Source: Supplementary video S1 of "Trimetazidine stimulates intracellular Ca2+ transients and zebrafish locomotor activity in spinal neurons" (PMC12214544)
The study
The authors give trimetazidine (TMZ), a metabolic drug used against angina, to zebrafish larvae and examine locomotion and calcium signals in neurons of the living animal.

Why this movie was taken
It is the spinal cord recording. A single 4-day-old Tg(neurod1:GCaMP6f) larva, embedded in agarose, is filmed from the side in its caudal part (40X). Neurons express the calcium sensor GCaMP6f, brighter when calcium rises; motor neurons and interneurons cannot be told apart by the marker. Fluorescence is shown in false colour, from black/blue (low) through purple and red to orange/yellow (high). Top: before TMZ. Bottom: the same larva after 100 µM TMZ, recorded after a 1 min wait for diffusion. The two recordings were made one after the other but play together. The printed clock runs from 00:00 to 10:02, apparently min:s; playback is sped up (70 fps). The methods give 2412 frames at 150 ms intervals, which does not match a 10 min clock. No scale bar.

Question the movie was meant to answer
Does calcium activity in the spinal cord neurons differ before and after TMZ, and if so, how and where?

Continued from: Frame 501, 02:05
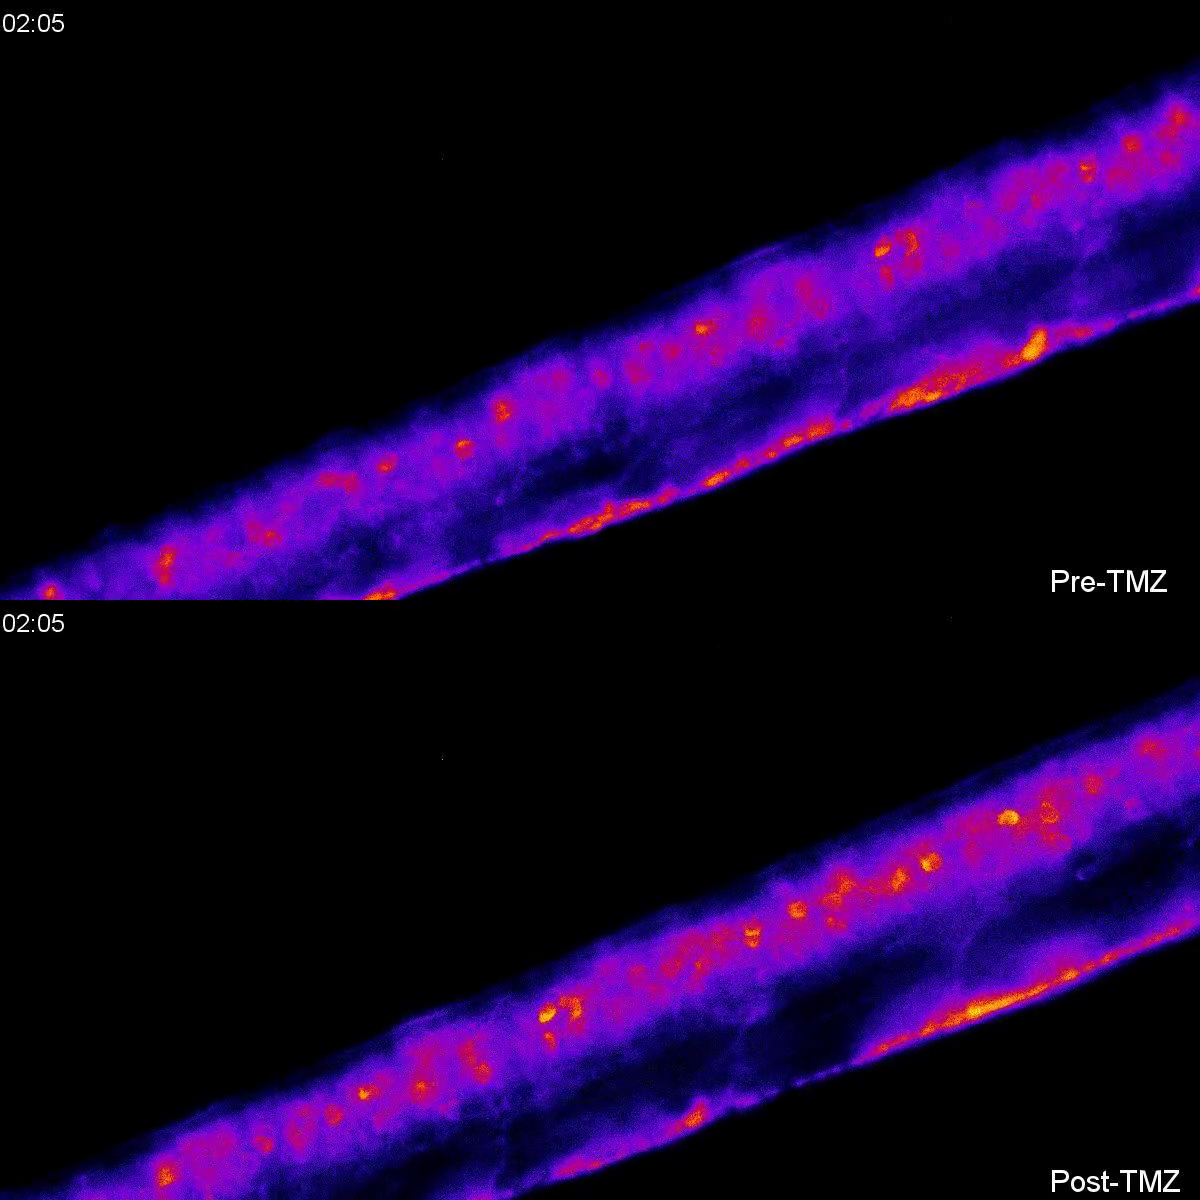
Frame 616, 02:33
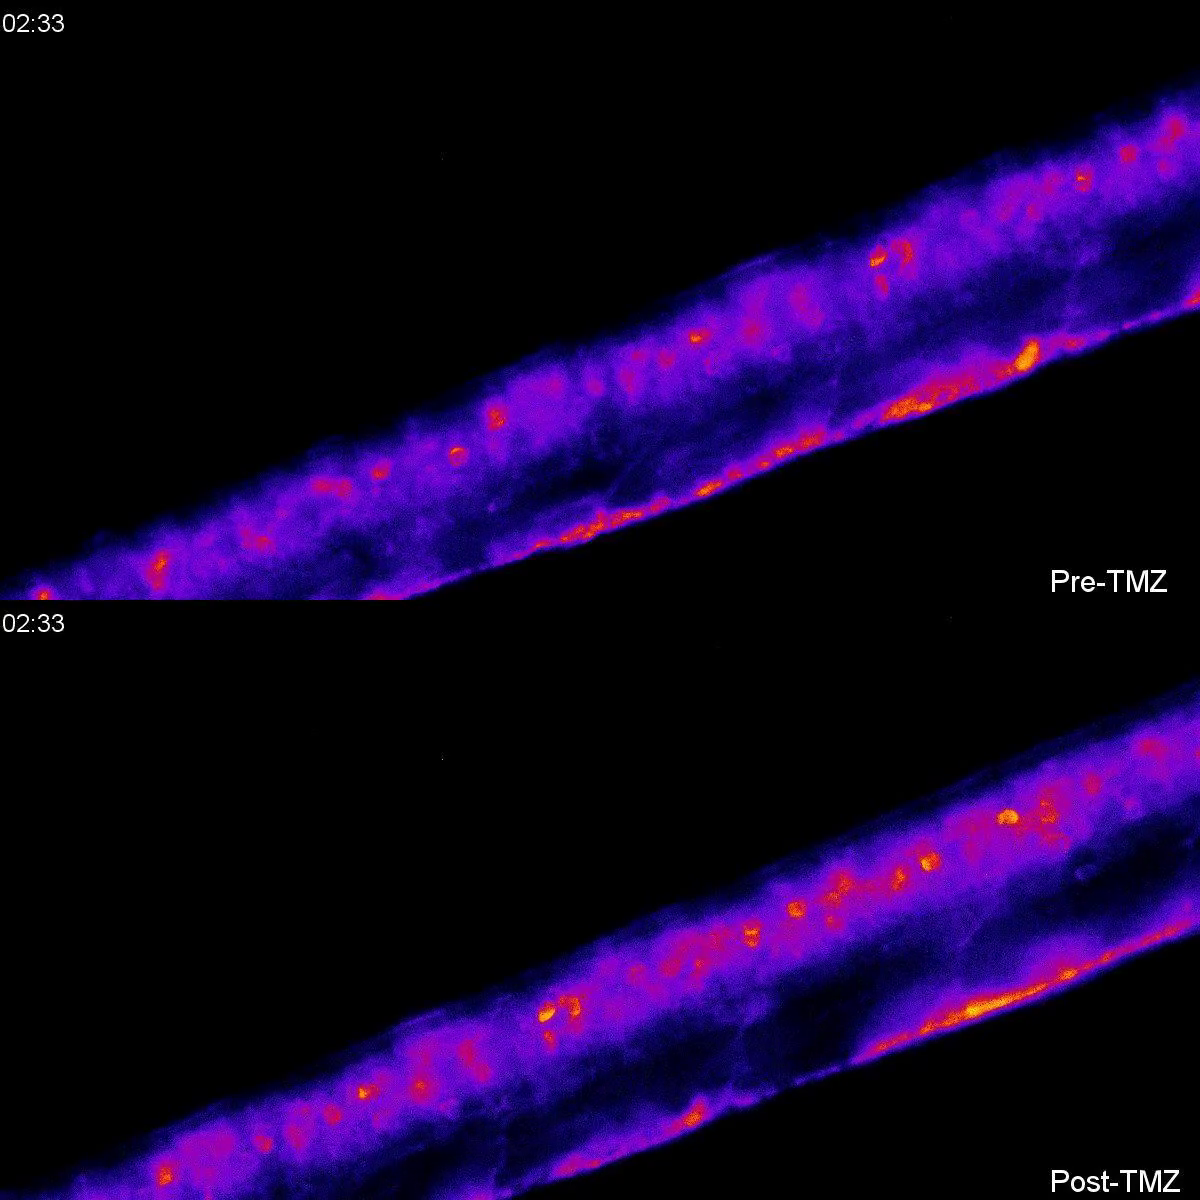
The post-TMZ spinal circuits slow down after their run of bursts. A weak cord-wide rise at 2:07 is followed by a clear one at 2:23, nearly 20% above rest, and a very small one at 2:31. At 2:23 calcium rises in both somata and neuropil while the ventral margin stays constant, and the somata are drawn out along the body axis, so the larva was probably moving. Within a second or so the signal is back near the plateau and the cells lie almost where they were. The nearly unchanged plateau between events suggests that each burst's calcium is cleared without building up at this pace.

Before TMZ, the calcium of the 2:05 burst clears, most of it within about 3 s, while the body settles back more slowly and then holds still. Fast clearance with slow mechanical recoil confirms that burst. No second one follows in this interval. The drug contrast is better framed as more frequent bursts on a higher baseline.

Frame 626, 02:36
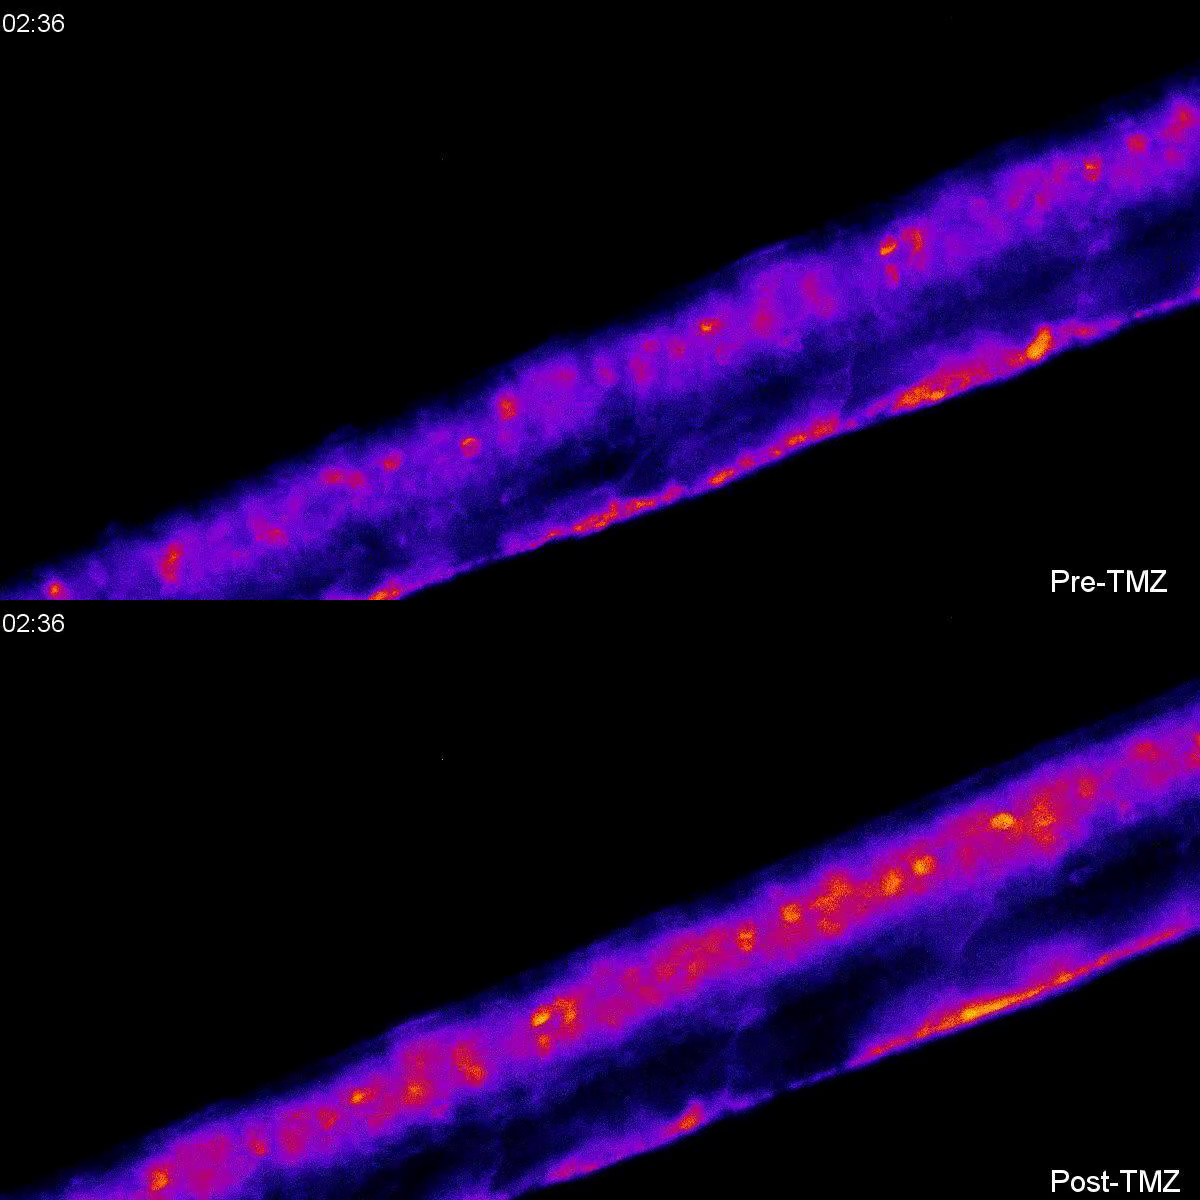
The untreated spinal cord now fires its strongest burst so far. At 2:35 calcium rises along the whole pre-TMZ cord, by about 60% in the stretch visible in both recordings, and most strongly toward its slightly deeper, probably rostral, end (nearly 80% against about 50% further caudally). Neurons beside the trio that were barely distinguishable light up, while the ventral margin stays nearly constant, so this is neuronal activation rather than refocusing. By 2:36 most of the signal is gone, as expected when firing stops and GCaMP6f releases calcium. The body has slipped by about a cell diameter, as at 2:05, which fits a vigorous motor burst.

After TMZ, the cord is at its plateau at 2:35 and rises together by about 24% at 2:36, with a small shift along the body axis: another probable swim attempt. The near-coincidence means nothing, since the recordings were made separately.

The pre-TMZ rise is larger than any resolved after TMZ so far, which argues against the drug enlarging individual bursts. More frequent firing and the higher resting signal remain.

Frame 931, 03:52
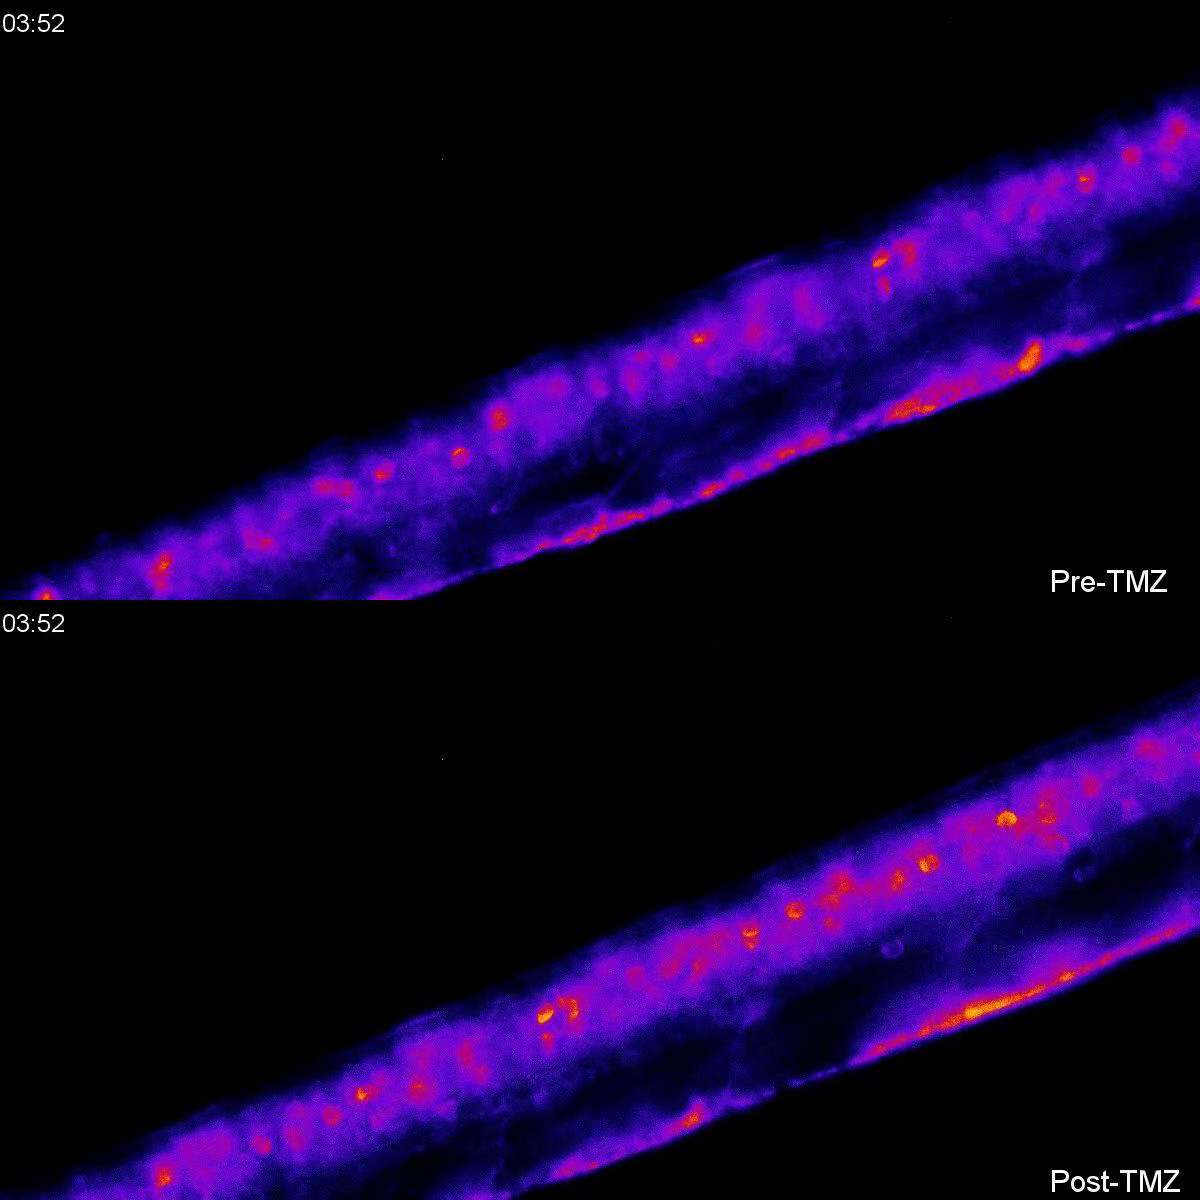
The post-TMZ spinal circuits burst repeatedly through this interval. Calcium rises along the whole visible cord about eleven times, at 2:41, 2:43, 2:50, 2:56, 3:11, 3:17, 3:27, 3:36, 3:41, 3:43 and 3:47, in somata and neuropil together, while the ventral margin stays nearly unchanged. Each rise is 7 to 27% above rest and has mostly faded within one to three seconds. Strong and weak bursts alternate irregularly, and the body moves little and comes back, so the same swim network is probably being recruited again and again for weak attempts.

The brightest somata still stand out between bursts, but the resting signal in matched neurons is declining slowly toward its pre-TMZ level. A ring-shaped cell just ventral to the cord is distinct at 3:52 but was not at 2:36; it may be a peripheral sensory neuron or a cell moving into focus.

Before TMZ, remaining calcium from the 2:35 burst falls and the cord then stays quiet, with only slow drift. The contrast in burst frequency is now large.

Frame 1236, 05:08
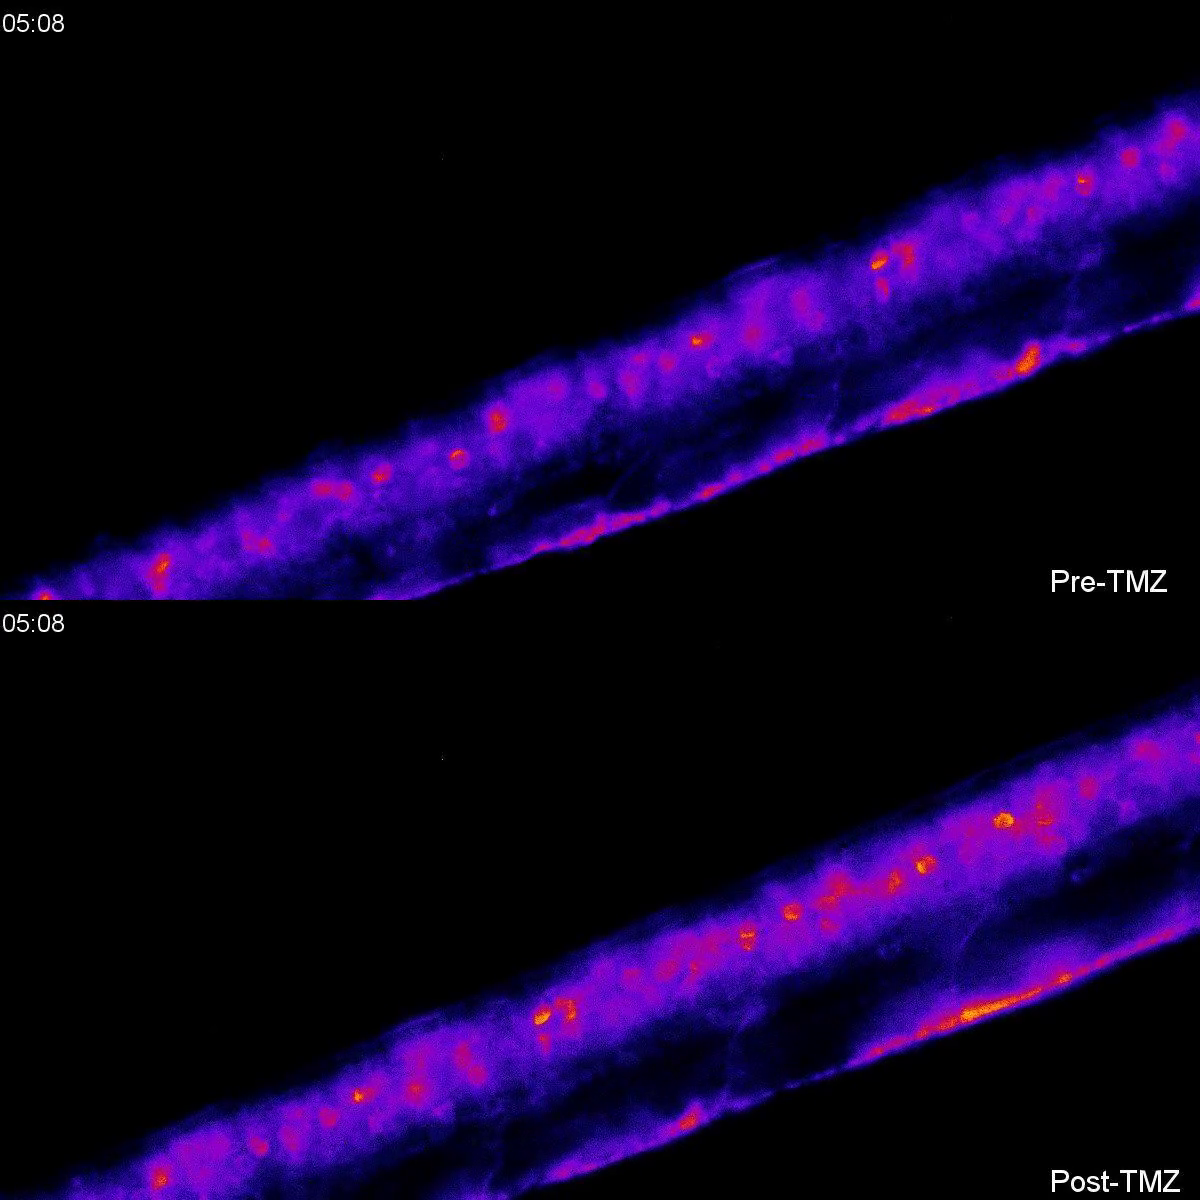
The post-TMZ spinal circuits rest from 3:47 to 4:09 and then burst almost without pause. About thirteen cord-wide rises follow by 5:08, every 4 to 7 s, the larger ones at 4:21, 4:36 and 5:02 reaching a quarter to a third above rest. Somata and neuropil rise together and the ventral margin hardly changes, so this is neuronal activation recruiting the network as a unit. Body shifts are small, at most about half a cell diameter, and reverse at once.

The spacing has become far steadier than before, which suggests a self-sustaining rhythm of short swim attempts with a brief recovery after each, driven perhaps by a descending command or by excitability within the cord. Calcium returns nearly to the same level after each burst, so clearance keeps pace.

The ring-shaped cell just ventral to the cord has faded again while the body drifted slightly, so its appearance probably reflects focus rather than lasting activation.

Before TMZ, the cord stays quiet with its resting pattern unchanged.

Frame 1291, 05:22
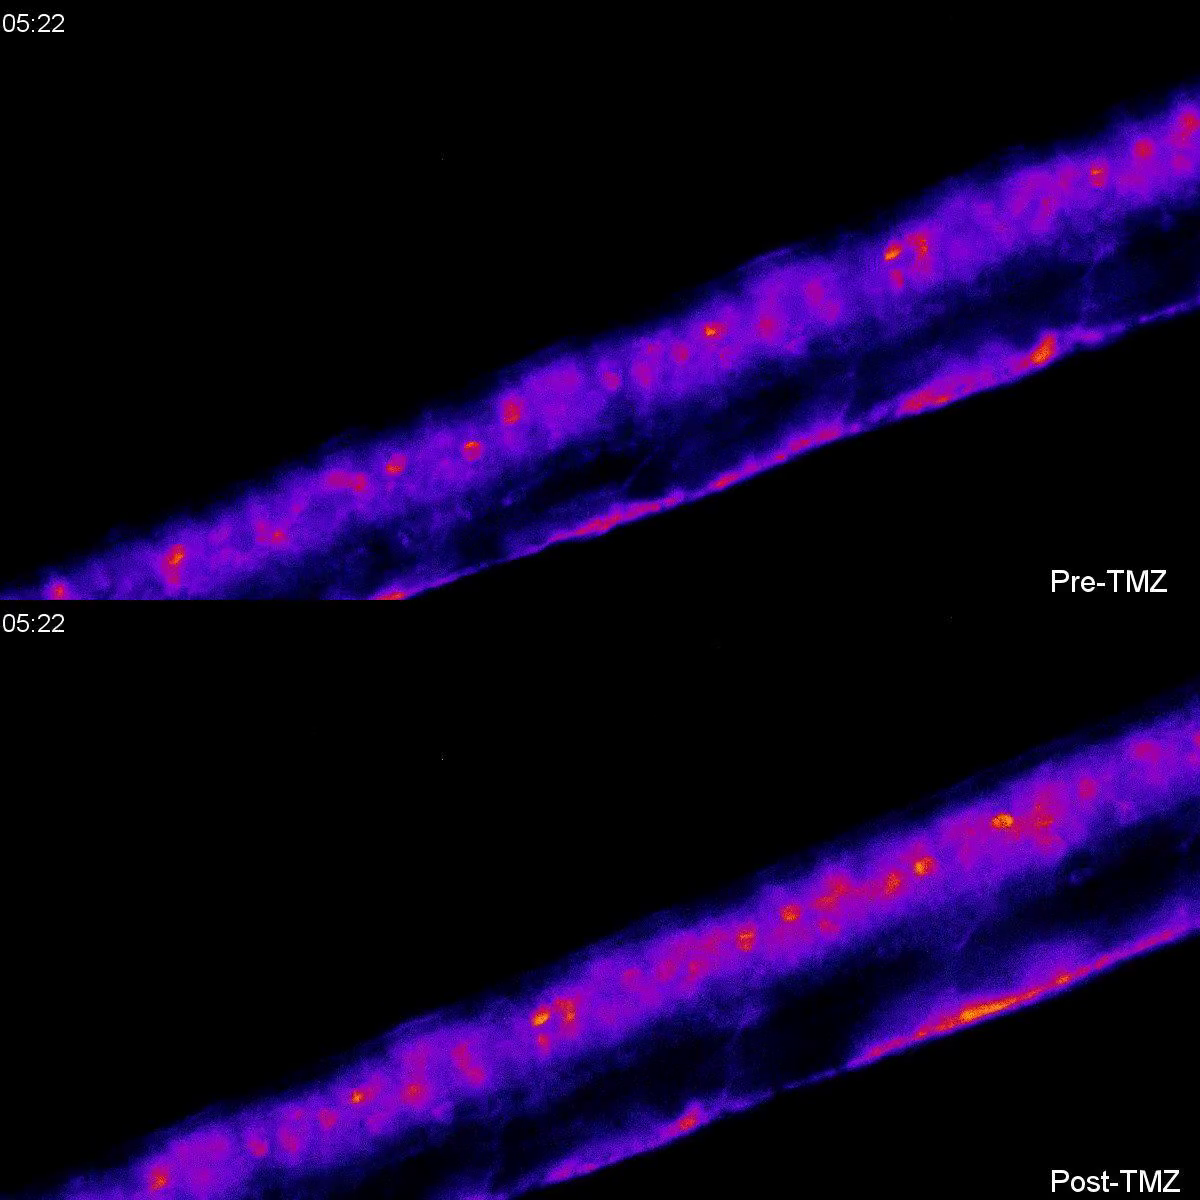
The post-TMZ spinal circuits keep up their rhythm of short bursts. Calcium rises in somata and neuropil along the whole visible cord at 5:10 and 5:13, by about 15 and 19%, and weakly at 5:18 and 5:22, while the ventral margin stays nearly constant. Most of the 5:13 rise has gone within 2 to 3 s, which fits a short burst followed by calcium clearance and GCaMP6f unbinding. The body hardly moves.

Before TMZ, the cord fires a motor burst of the same kind as at 2:05. At 5:21 the whole tail dims, the ventral margin far more than the cord, as if the trunk were swinging out of focus. By 5:22 the margin is exactly as bright as before, the body has slipped along its axis by nearly a cell diameter, and cord calcium is about 15% above rest, strongest toward the probable rostral end and including the trio. Focus has recovered, so the extra signal is neuronal. The untreated cord thus fires rarely but with strong movement, while the treated cord fires often with little.

